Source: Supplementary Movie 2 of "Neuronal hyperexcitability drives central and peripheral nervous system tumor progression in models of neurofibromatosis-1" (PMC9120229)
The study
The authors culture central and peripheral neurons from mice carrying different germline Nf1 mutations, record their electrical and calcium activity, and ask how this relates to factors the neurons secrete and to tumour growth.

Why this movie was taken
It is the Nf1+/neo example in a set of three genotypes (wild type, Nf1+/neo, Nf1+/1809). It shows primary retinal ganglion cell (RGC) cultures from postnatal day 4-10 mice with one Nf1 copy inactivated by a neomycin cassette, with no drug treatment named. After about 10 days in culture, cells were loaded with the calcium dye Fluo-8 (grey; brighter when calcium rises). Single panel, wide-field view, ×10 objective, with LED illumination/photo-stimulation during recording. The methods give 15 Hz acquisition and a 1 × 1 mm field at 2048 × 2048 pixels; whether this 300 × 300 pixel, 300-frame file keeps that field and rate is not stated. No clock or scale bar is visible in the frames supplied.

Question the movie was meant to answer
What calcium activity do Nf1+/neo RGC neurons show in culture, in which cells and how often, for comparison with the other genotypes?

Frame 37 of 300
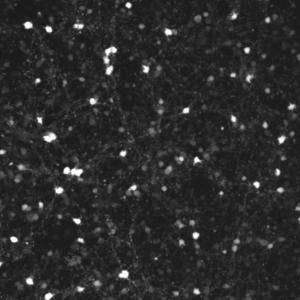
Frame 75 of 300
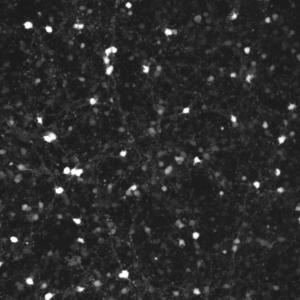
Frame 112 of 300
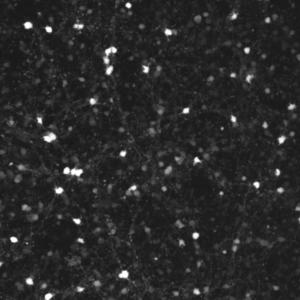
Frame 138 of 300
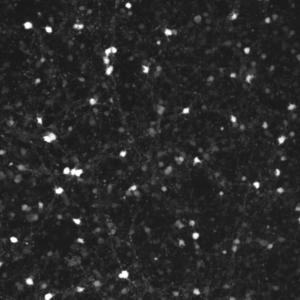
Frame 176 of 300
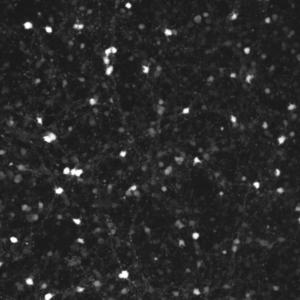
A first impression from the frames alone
Partner alternation may be a phase split between two slow-recovering groups, not mutual inhibition. Seen: both partner groups fired together near frame 41, so one does not always silence the other. Both then missed the first group's burst near 85. Three of the four upper-half somata fired off-beat near 117, the trio fired near 132, and the two groups alternated from then on. Inference from the noted times: the upper-half group failed to join about 44 frames after a burst (41 to 85) but joined about 52 frames after one (117 to 169). The trio missed at gaps of about 36 to 44 frames and fired at about 65 or more. A recovery time longer than the first group's period, plus the single off-beat burst that separated the phases, would explain nearly all the skipping without inhibitory wiring. Slow afterhyperpolarisation and synaptic depression are both known to impose long recovery; neither is shown here. One upper-half soma missed the burst near 117, so the split is not perfectly uniform.

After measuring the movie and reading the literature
Two neuron groups take turns joining bursts
In one dish of mouse retinal neurons, two small groups of cells first burst together with a faster group and then joined only every other burst, in turn; slow recovery fits seven cells well, but two cells in the same network break the rule and the cause was not tested.

The deciding tests, blocking inhibition and recording for longer, cannot be done on this file, and two cells go against the simple form of the idea.

What is seen is solid. In this Nf1+/neo retinal culture a core group bursts eight times, its intervals shrinking from 56 to 29 frames. Three cells (T) and four cells (F) join only some of these bursts. All seven fire at frame 30 and all seven miss the core burst at 71. Three F cells, plus a dim fifth, fire off-beat at about 105; T joins at 118; from then on T and F take turns. Drift, clipping and repeated frames are excluded. T's burst ends follow the core in 4 of 4 bursts (p about 0.015). Burst starts alone are not significantly locked for either group, and F's overall coupling is weaker, p 0.067.

Slow recovery fits these seven cells: 48 of 49 joins and skips obey one limit of 42-51 frames. Most of that is built in, because once turns are established a skip is one core period and a join is two. Only rounds 2 and 3 are independent. They fit in 13 of 14 cases, but any limit from 42 to 86 frames fits equally well.

Against it: F cell 161,102 did not fire off-beat, was 86 frames rested, and still missed the next core burst. Core cell 242,126 missed a burst after 55 frames yet joined five after 29-41; including it lowers the fit to 49 of 56. The limit therefore cannot be a common property of single cells in this network. Recovery of each partner circuit's shared input could rescue it, but that is inference.

Compulsory mutual inhibition fares worse: both groups fire together in round 1, both are silent in round 2 with neither firing, two of three off-beat F bursts ended before T began, and skipped rounds show no dip (19 of 21 residuals positive). Calcium is a poor reporter of inhibition, so a conditional form remains possible, as do changing core drive and loosely coupled oscillators.

No other movie of five shows turn-taking. In Movie 8 a three-cell subset skips at gaps of 26 and 47 frames and joins at 50-89, a related but small case.

The paper reports firing rates and single-cell traces only. Models of retinal waves already let recovering cells sit out a round. What remains new is fixed groups taking opposite turns in culture: one field, few events, mechanism untested.

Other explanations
(1) State-dependent inhibition (T onto F, or shared), about 22%. For: 161,102's miss at 116 comes as T fires. Against: T and F co-active at 30-42 (7 of 7 cells); both silent at 71 with neither firing; in 2 of 3 F cells the off-beat drive ended (116, 117) before T started (118), one ended after (121); no downward dip in skipped rounds: 19 of 21 residuals from the extrapolated decay are positive, 0.2-6.7 grey levels, two slightly negative (-0.4, -1.1), against +65 in a joined round. Limit: exponential extrapolation is biased and calcium reports inhibition poorly, so not excluded.
(2) Weakly coupled or independent oscillators whose phases mesh, about 15%. For: onset locking alone is not significant in T or F; F joint p 0.067. Against: T burst ends match the core in 4 of 4.
(3) Changing core drive, about 15%. For: core amplitude and duration change through the record; round 1 needed 15 frames of core firing before partners joined and round 2 lasted only about 16; 242,126's graded, alternating bursts look like graded drive. Against: later joins came within 0-5 frames of core bursts about as short.
(4) Artefact, under 3%: no drift, duplicates or clipping, and other groups in the field keep unrelated periods.

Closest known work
Nearest opened: PMC4256014 (passages), retinal-wave model where slow after-hyperpolarisation lasting tens of seconds makes a mosaic of recruitable and refractory cells with variable participation. Same principle. Left as new here: fixed groups taking opposite turns 2:1 in a dissociated culture. PMC2098868 (opened, passages): activity-dependent refractory periods in retinal waves, but with non-repeating borders. PMC3219625 (opened, passages): model in which adaptation plus strong global inhibition makes excitatory clusters fire every few cycles; same cluster skipping, gamma timescale, and shows recovery and inhibition can act together. PMC7615720 (abstract only): anti-phase bursting through depressing inhibitory synapses, the rival in model form. Nine searches found no experimental report of counter-phase groups in RGC culture; several returned off-topic results, so this is weak evidence of absence.

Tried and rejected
First clustering over all derivative peaks picked up edge jitter; the stricter detector replaced it and recovers A, T and F. Some a check groups in Movie 1 are slow common drift and were not used. Another group's burst at about 100 precedes F's off-beat burst, but its later bursts at 218 and 273 have no F burst with them, so it is not supported as the trigger. The claim that F's off-beat drive stops as T starts was dropped: 2 of 3 cells stopped before T. Treating all 49 join/skip cases as independent was rejected.

